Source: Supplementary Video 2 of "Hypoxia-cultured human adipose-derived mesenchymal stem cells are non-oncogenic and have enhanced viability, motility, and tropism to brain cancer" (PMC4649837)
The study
The authors culture human adipose-derived mesenchymal stem cells (hAMSCs) in low oxygen (hypoxia, 1.5% O2) or standard oxygen (normoxia, 21% O2) and compare their growth, survival, differentiation, safety, movement and response to glioblastoma, in culture and in mice.

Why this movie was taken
It is the 3D-nanopattern migration assay on commercially bought hAMSCs, alongside the same assay on patient-derived cells. Cells sit on a transparent, laminin-coated polyurethane acrylate surface with parallel nano-ridges and grooves (grooves 350 nm wide, 150 nm high). Left panel: normoxia-cultured cells; right panel: hypoxia-cultured cells. The small inset at top right is labelled as the assay. The panels are greyscale transmitted light, apparently phase contrast, with no fluorescent marker visible. The methods state 6 h of recording at 10-min intervals, but the file has more distinct frames than that would give, so the frame interval is uncertain. No clock or scale bar is visible. Printed text is a summary by the authors, not image data.

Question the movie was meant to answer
How do the shape, alignment and movement of hAMSCs on the nanopattern compare between the two oxygen culture conditions?

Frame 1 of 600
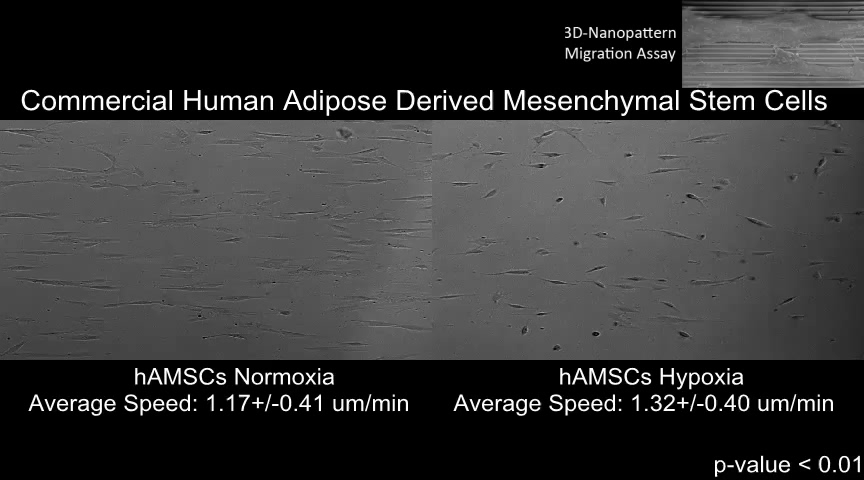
These mesenchymal stem cells crawl by gripping laminin through integrins, pushing out an actin-driven front and retracting the rear with actomyosin. On similar gratings, each adhesion in other cell types stays within one ridge or groove and matures mainly lengthwise, with stress fibres aligned to it (PMC5394287), so cells elongate and move back and forth on one axis. The experiment asks whether prior culture in low oxygen, which in many cells stabilises HIF and shifts metabolism and cytoskeletal genes, changes that guided movement.

At the start, the normoxia-cultured cells are already well spread and guided: most are long, thin and flat, lying parallel to one another along what is presumably the ridge axis, often with drawn-out tails. The hypoxia-cultured cells are sparser and more compact. Many are short, thick spindles on the same axis, but others lie obliquely or remain rounded and dark, suggesting weaker or less complete spreading. That could reflect their oxygen history, but more recent attachment, lower density or a stressed subset would look similar. A single frame cannot show migration; the printed speeds, slightly higher after hypoxia, are the authors' measurements and remain to be compared with the cells' movement.

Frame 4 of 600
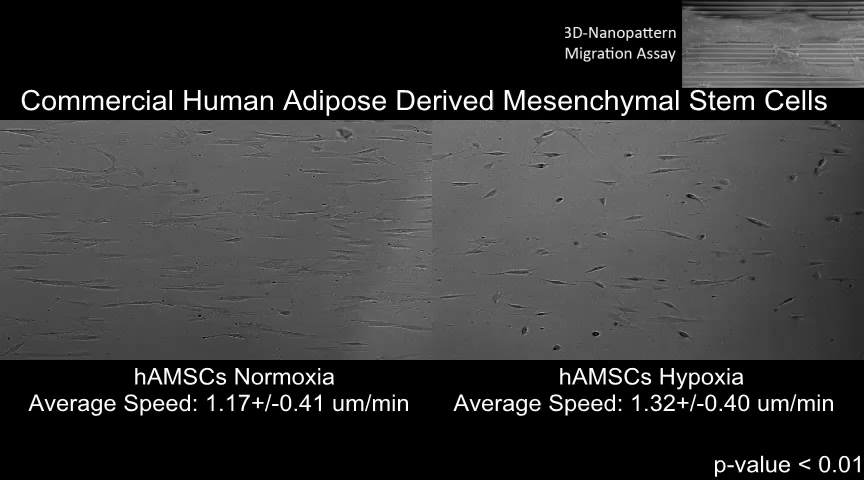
Neither population has moved or reshaped, because the same recorded image is still being held. The normoxia-cultured cells keep their long, parallel form, and among the hypoxia-cultured cells the compact spindles, the oblique cells and the rounded ones all keep exactly the same outlines, with no tail released and no new front extended. The stillness therefore says nothing about pausing, adhesion strength or viability in either group. Mesenchymal crawling is slow in any case, since a cell must build new integrin adhesions at its front and dismantle old ones at its rear: at the authors' printed speeds of just over 1 µm/min, a shift by a noticeable part of a cell length takes many minutes. It remains open whether the rounded hypoxia-cultured cells are still spreading, stressed or simply paused, and whether either group moves faster.

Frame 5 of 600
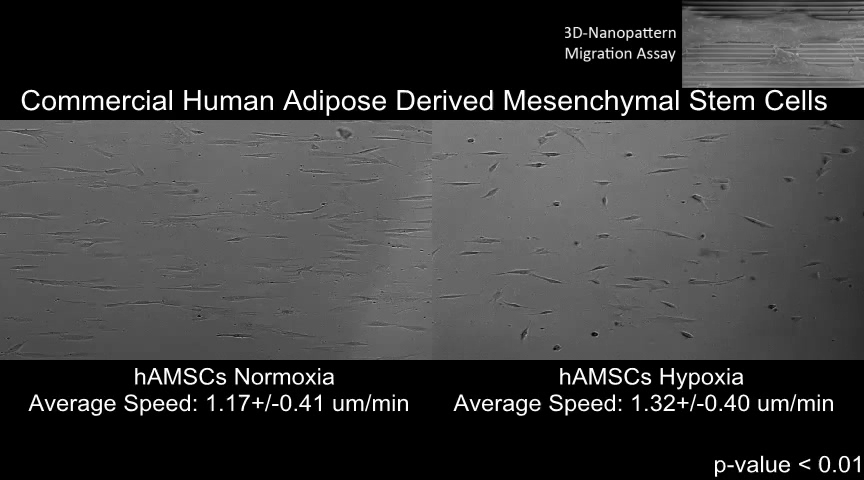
Both populations are now moving, and several normoxia-cultured cells crawl along the shared axis in opposite directions. One dark spindle near the bottom has shifted toward the right-hand end of the axis with little sideways drift, while a flatter neighbour has shifted left. The ridges thus seem to set an axis but no preferred direction, so each cell probably chooses its own front. In the upper left, a long process that curved across the pattern has shortened to an oblique stub. Its off-axis adhesions probably failed under actomyosin pulling, although a cell sliding past could look similar.

Many hypoxia-cultured spindles shift only slightly, and a long arched process at the top of their field persists. Others contract sharply: a pale, spread cell at the upper left gathers into a dark ball, and an oblique spindle toward the right draws in to a compact body beside a small particle. Rising cortical tension with loss of adhesion would do this, whether before re-spreading, division or detachment. The whole change comes as one jump after identical frames, so each image is probably held for several frames and one step spans minutes. One step cannot rank the speeds.

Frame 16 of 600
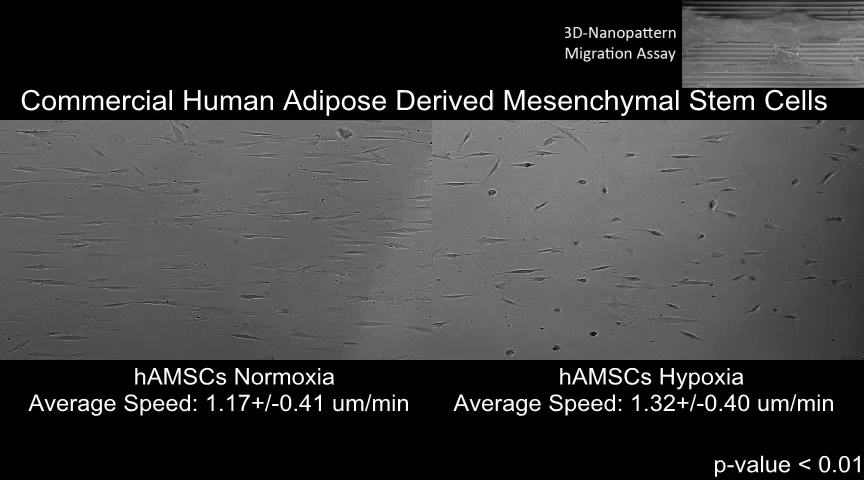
The hypoxia-cultured cells are switching between rounded and spread shapes in both directions. Compact, dark cells in the upper left of their field lengthen into oblique spindles, and the cell toward the right that had contracted also stretches out again, so rounded cells can be viable, rebuild adhesions and push out actin-driven processes. Meanwhile an oblique spindle in the upper left contracts in place into a smooth, rounded body, and another near the bottom also gathers up. Cortical actomyosin tension and adhesion loss probably drive this, as when cells prepare to divide, but no daughters appear, so detachment or stress remains possible. Two other rounded cells below stay unchanged.

Some of the re-spreading cells stretch obliquely, showing that the ridges bias spreading without enforcing it. Normoxia-cultured cells keep gliding along the axis as long spindles, with little reshaping. Movement in both groups comes in steps because each image is held over three frames.

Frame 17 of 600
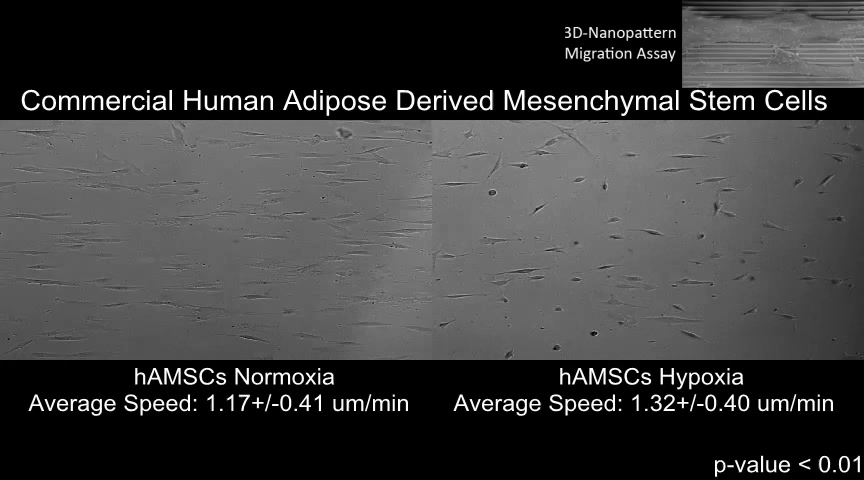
Cells in both populations are taking another crawling step, and the normoxia-cultured cells now show the rear-release phase. Two long spindles near the bottom, nearly touching end to end, have opened a gap, mainly because the right-hand one thinned and shortened the end facing its neighbour. Its adhesions there probably let go under actomyosin pulling, perhaps after contact, though two crawlers drifting apart would look similar. Nearby spindles slide right or left with almost no sideways drift, supporting an axis without a preferred direction. At upper left, one of two oblique cells has flattened into a pale, fan-like shape, so some normoxia-cultured cells also spread off-axis.

Among the hypoxia-cultured cells, a small compact cell in the upper part of the field draws out into a short spindle. At the upper left, one oblique spindle retracts into a blunt shape while another swings slightly further across the ridges, so not every step brings a cell closer to the axis. The cell that rounded earlier stays round without daughters, leaving division, stress and detachment open. One step still cannot rank the speeds.

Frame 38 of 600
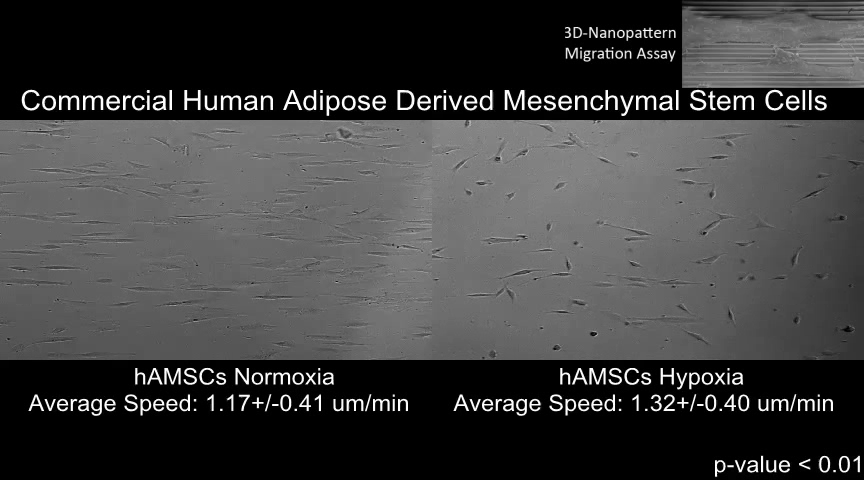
Hypoxia-cultured cells are dividing on the nanopattern as well as crawling. Early in this interval, the cell that stayed rounded at the upper left resolves into two touching bodies, which flatten over the next images and stretch out end to end along the ridges. Its rounding was therefore mitotic: cortical tension and adhesion loss, then cytokinesis and re-adhesion to laminin. Just below it, an oblique spindle also shortens into a dark ball, but it stays a single compact cell as a reshaping neighbour moves up beside it, so no division follows. A long spindle at the left edge collapses abruptly while the two daughters disperse, again without adding a cell. Rounding alone is thus not proof of mitosis; another compact cell lower down re-spreads obliquely, and two dark ones at the bottom stay inert, perhaps dead or detached.

Most normoxia-cultured spindles keep sliding along the ridges, but they round too. Near their right edge, one spindle draws into a dark, compact body and then re-extends as two spindles that part along the ridge, probably daughters, although no cleavage is caught. Another, in the upper right, gathers into a compact body. Cycling therefore probably occurs in both groups, and it interrupts crawling and alignment.

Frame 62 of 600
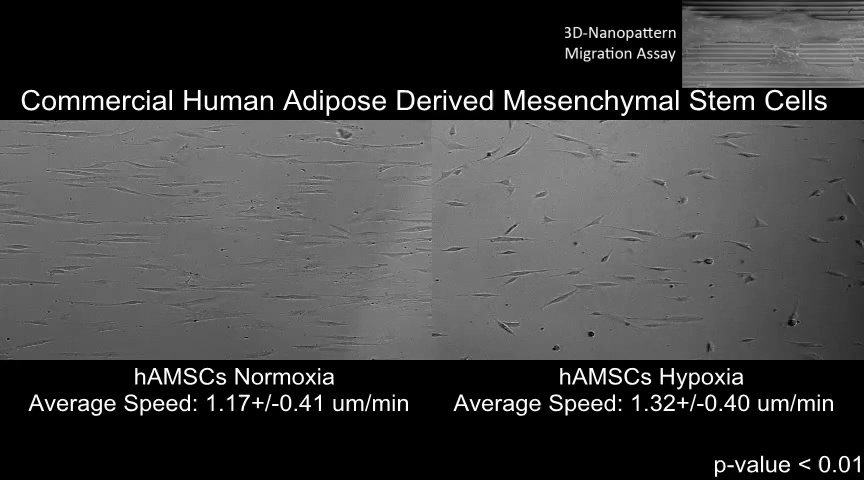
A normoxia-cultured cell divides. In the upper left of its field, an aligned spindle shortens into a dark, rounded body, cleaves within one image into two touching bodies lined up along the ridge, and these flatten over the next few images. The cleavage follows the mother's long axis, as expected if retraction fibres keep a memory of interphase shape, known in other cells (PMC7614879). Mitotic rounding is therefore not exclusive to the hypoxia group. Another normoxia-cultured cell, in the upper right, stays compact and sends curved processes across the ridges, while most others slide along the axis.

Contact guidance acts on hypoxia-cultured cells as they re-spread. At the left edge of their field, one of two compact cells draws out along the ridge axis, probably because integrin adhesions last longer along a ridge than across it, then broadens into a pale, branched shape as it meets an oblique spindle. A cell standing almost across the pattern touches a compact neighbour to form an L; the pair then separates, the neighbour ending as an aligned spindle and the upright cell gathering into a dark ball. Other cells are newly rounded, without visible daughters, while the two dark bodies at the bottom barely move, strengthening the case that they are dead or inert.

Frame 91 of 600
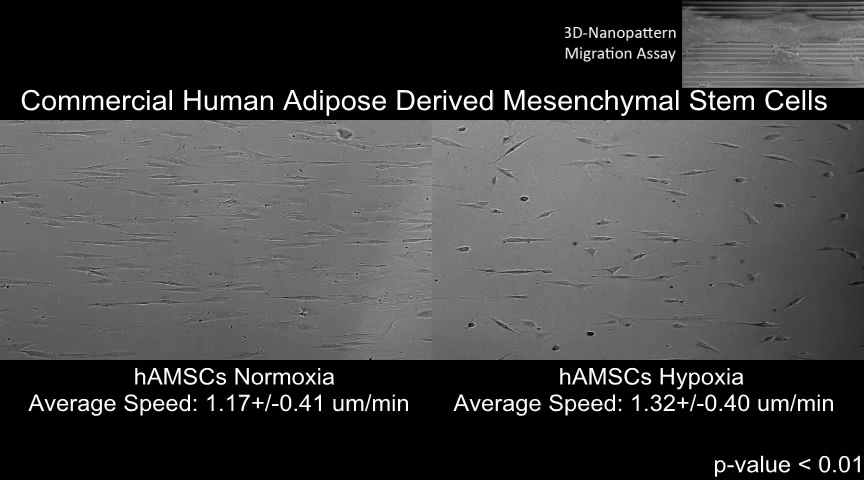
The hypoxia-cultured population is still cycling as it migrates, and several cells cleave. Right of centre, the cell that had rounded while trailing a thin tail splits into two bodies that draw out end to end along the ridges. In the upper middle, a spindle draws into a dark ball, splits into two touching bodies within about 20 min if images are 10 min apart, then re-spreads as two small spindles near the ridge axis. Daughters probably realign quickly because adhesions and retraction fibres along the ridges outlast the rounding. At the left edge, another spindle rounds and pinches into two touching bodies, but the constriction then fades and the cell begins to elongate as one outline, so the daughters may lie in line or cytokinesis may have failed. A compact cell in the upper left rounds later and looks premitotic, though stress remains possible. A large dark ball at the lower right re-spreads as a spindle, whereas the dark bodies at the bottom never do and are probably dead.

Guidance remains permissive: a lower oblique spindle travels diagonally across the ridges before flattening, whereas a central spindle stays strongly drawn out along them. Normoxia-cultured cells remain long and mostly on-axis, although one in the lower right rounds and then flattens into a broad, pale shape. Rounded cells crawl little, so division could pull down either group's apparent migration.

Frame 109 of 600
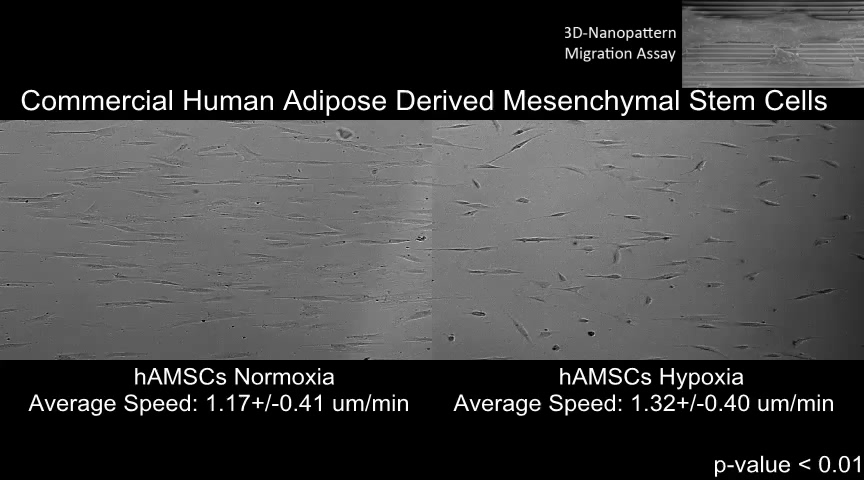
The hypoxia-cultured cells complete another division. The upper-left cell flagged as premitotic stays round and stationary, splits quickly into two touching dark bodies, then flattens into a paler shape in the same place. That settles its rounding as mitotic rather than stress: the cortex relaxes after cytokinesis and integrin adhesions to laminin are rebuilt, although the daughters are not yet clearly separate. The cell at the left edge that had pinched into two lobes is now one long spindle along a ridge, so either its daughters lie end to end or its cytokinesis failed.

Guidance is also being overridden. In the centre, an oblique spindle contracts into a compact shape beside a neighbour, then draws out into a curved cell almost perpendicular to the ridges. In the upper right, another cell goes from an aligned spindle to a triangle to an oblique shape. A competing front probably formed off-axis, perhaps after contact in the first case, letting the cells re-polarise.

Normoxia-cultured cells keep shifting along the axis with no clear division, although one in the upper right draws into a compact, dark body.

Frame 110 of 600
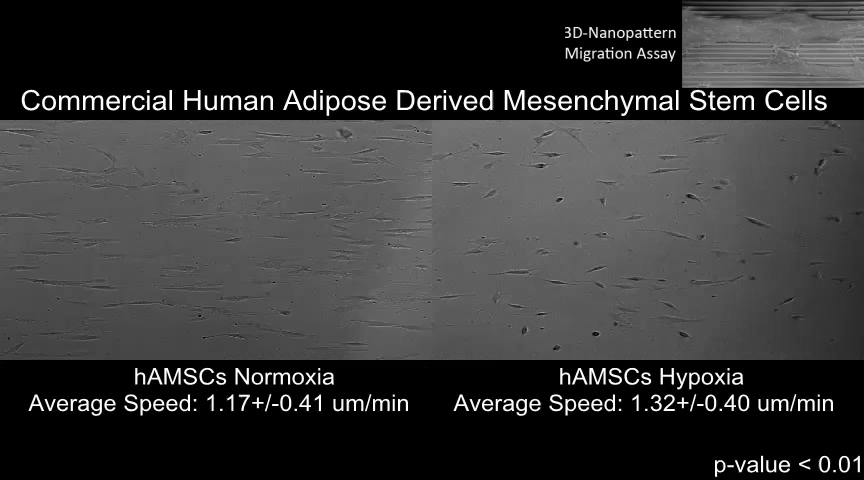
No migration explains this step: nearly every cell in both populations changes place and shape at once, far beyond one crawling step, so the recording has restarted. The normoxia-cultured cells again show the long process curving across the ridges at upper left. The hypoxia-cultured cells again show the arched process at the top and many short, dark, compact bodies, matching the opening arrangement. The sudden rounding is therefore not synchronous mitosis or detachment, and events from here on should not be counted as new divisions.

Each image is held for three frames, so one pass contains 36 images, close to the stated 6 h at 10-min intervals. Cells in clear divisions were then fully rounded for roughly 10–30 min before they cleaved, plausible for human cells.

Set against this start, the normoxia-cultured cells ended the pass much as they began, long and aligned. Several hypoxia-cultured cells ended as longer spindles along the ridges, though others stayed compact or oblique, so guidance became stronger only in part.

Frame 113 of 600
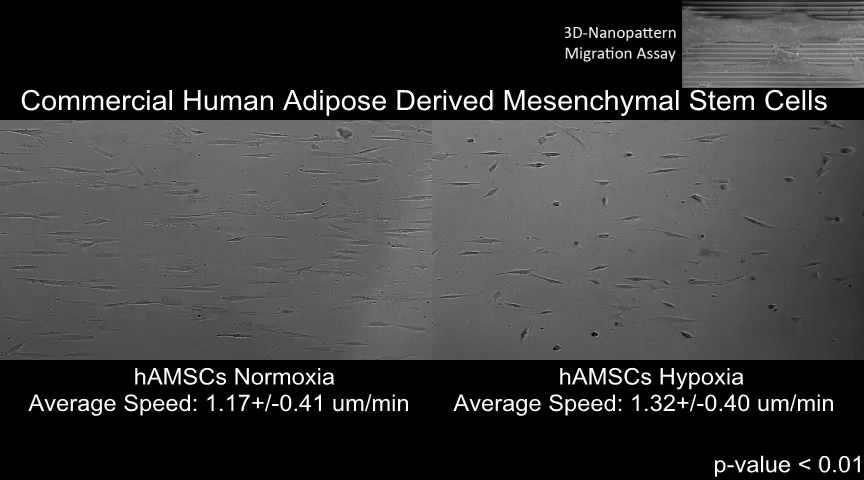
The cells are repeating their first crawling step, which supports the earlier reading that the recording restarted; these movements are not new evidence. The second view does clarify how normoxia-cultured cells advance. A dark spindle near the bottom moves toward the right end of the axis as its left end draws in, while a neighbour slides left. Rear adhesions are therefore probably releasing under actomyosin tension as the front keeps its grip on the ridge. The curved process at upper left again gives way to a short oblique stub, consistent with weaker off-axis anchorage, though a cell sliding past remains possible.

Most hypoxia-cultured spindles barely shift, and the two dark bodies at the bottom stay put. Toward the right, an oblique spindle again draws in to a compact body beside a small particle that never moves. The first pass showed this cell stretching out again soon afterwards, so this is a reversible contraction rather than detachment. Nothing here shows the hypoxia group moving faster.

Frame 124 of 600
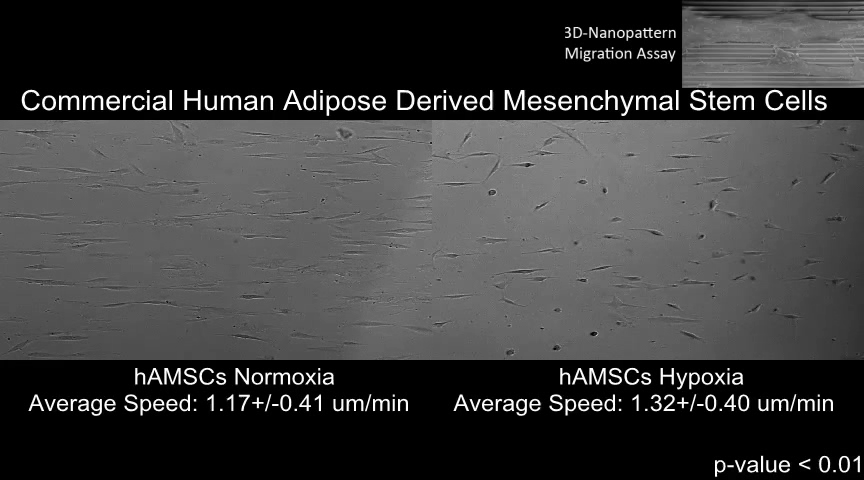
The hypoxia-cultured cells are replaying their early shape changes, so these are not new events, but the known outcome now clarifies them. In the upper left, the oblique spindle shortens and thickens into a lemon shape, then a smooth ball, over a few images. This is the cell that divided in the first pass, so its retreat was mitotic rounding, with cortical actomyosin tension rising as adhesions to laminin were dismantled. Its two compact neighbours do the opposite, drawing out into oblique spindles, so re-spreading and mitotic entry overlap here.

The bottom oblique cell first lengthens and shifts left, then rounds, so a migrating cell can lose its front quickly; no daughters are visible yet. Toward the middle right, a triangular cell narrows back onto the axis, probably as one front outcompetes the others along a ridge.

Normoxia-cultured spindles slide along the axis with little reshaping. The hypoxia group thus looks more changeable in shape, which is not the same as faster.

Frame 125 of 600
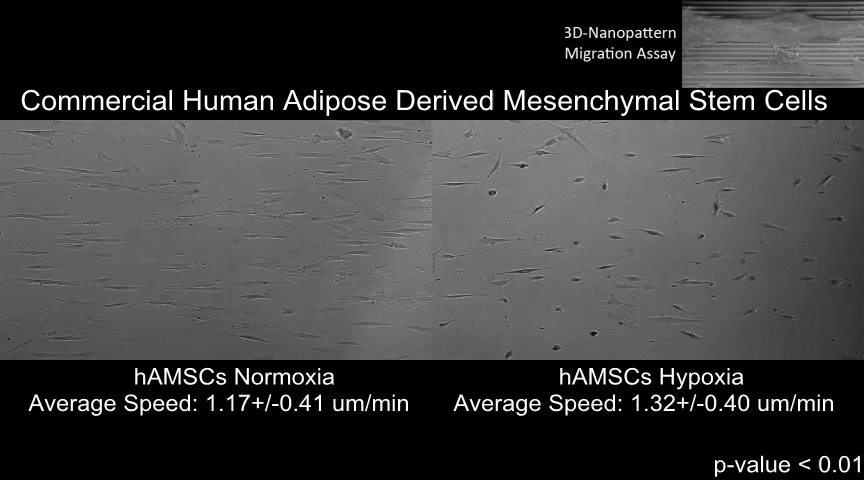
Both populations are repeating a crawling step already seen in the first pass, so this adds no new events, but the repeat view refines how normoxia-cultured cells move. The two nearly touching spindles near the bottom separate again. Both facing ends draw back, the right-hand one further as it thins to a thread, so contact may have prompted release on both sides. Other spindles shift right or left along the ridges while keeping their length, which suggests that front advance and actomyosin-driven rear release are roughly balanced.

At upper left, two oblique cells become paler and broader almost in place, one of them fan-like. They have probably flattened as actin-driven edges spread across several ridges, gaining contact area without much travel.

In the hypoxia field, one compact cell again stretches into a short spindle, while an oblique spindle at the upper left swings further across the ridges and the one above it retracts. The cell known to divide later stays round, consistent with mitosis still in progress.

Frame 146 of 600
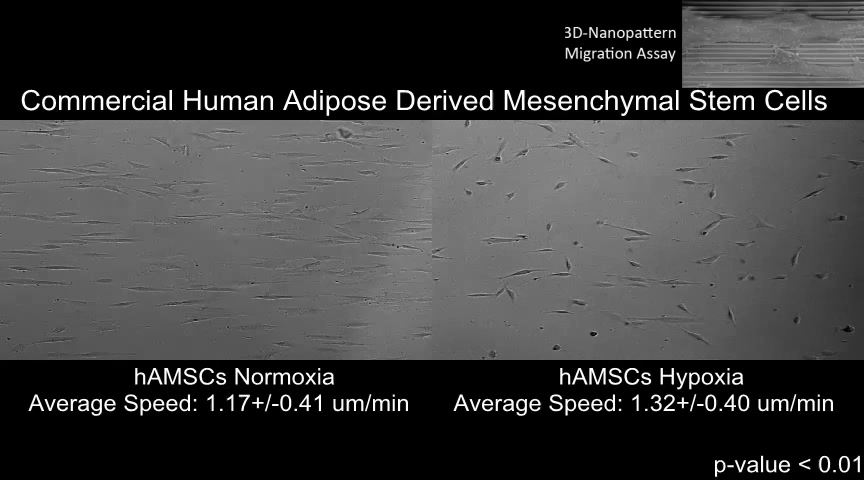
The hypoxia-cultured cells are replaying their first cycling phase, and following each cell separates the firm division from the doubtful ones. The upper-left mitotic cell cleaves into two touching bodies, which flatten by the next few images and then stretch end to end along the ridges, so daughters realign within about half an hour if images are 10 min apart. Below it, an oblique spindle shortens gradually into a dark ball but remains one cell beside a reshaping neighbour, so this is reversible rounding. At the left edge, a long spindle collapses abruptly beside the two daughters, and three cells follow where there were three. Lower down, the rounded cell re-spreads obliquely and meets its triangular neighbour in a V, again two cells before and after.

The normoxia-cultured cells show a probable division of their own. Near the right edge, a spindle gathers into a dark body for about two images, re-extends, and is then two spindles drawing apart along one ridge, each with a small bead at the facing end. Cleavage itself is not visible, so a hidden overlapping neighbour remains possible. Another spindle in the upper right gathers into a compact body, while most keep gliding along the axis.

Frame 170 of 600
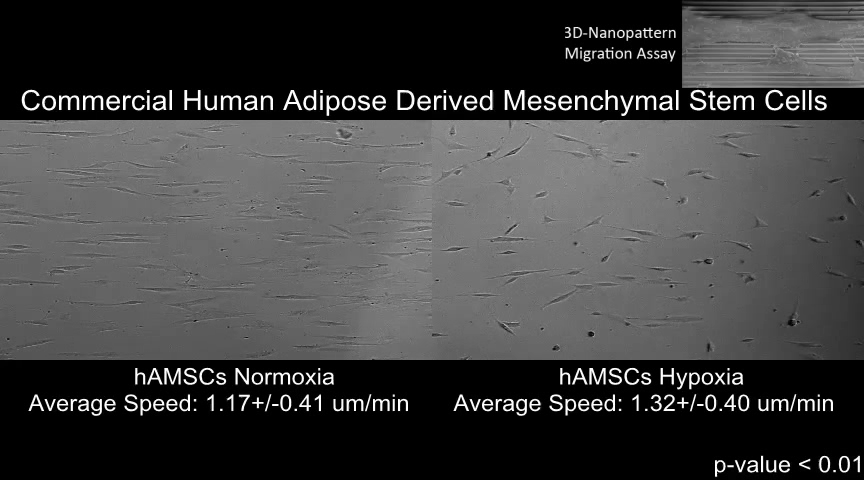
The cells are replaying the re-spreading phase, which includes the clear normoxia division. The upper-left normoxia-cultured spindle is fully rounded for only about one image before it cleaves, and its two daughters lie in line along the ridge and flatten over the next two or three images. They probably re-spread along adhesions and retraction fibres left by the elongated mother. The upper-right cell behaves differently: a compact, textured body sends curved processes across the ridges and settles beside a broad, flat neighbour without any cleavage, so it is most likely remodelling rather than dividing. Protrusion thus seems to explore several directions before adhesions along the ridges take over.

In the hypoxia group, the compact cell that enters at the left edge meets the upright cell to form an L, then elongates along the ridge alone. The upright cell lets go, gathers into a dark ball and ends beside an oblique spindle farther up, so contact may have redirected both partners. The pale branched shape nearby is a different pair, a spindle whose broadened end meets an oblique cell. Right of centre, another cell draws into a dark, rounded body with a thin tail, without daughters yet.

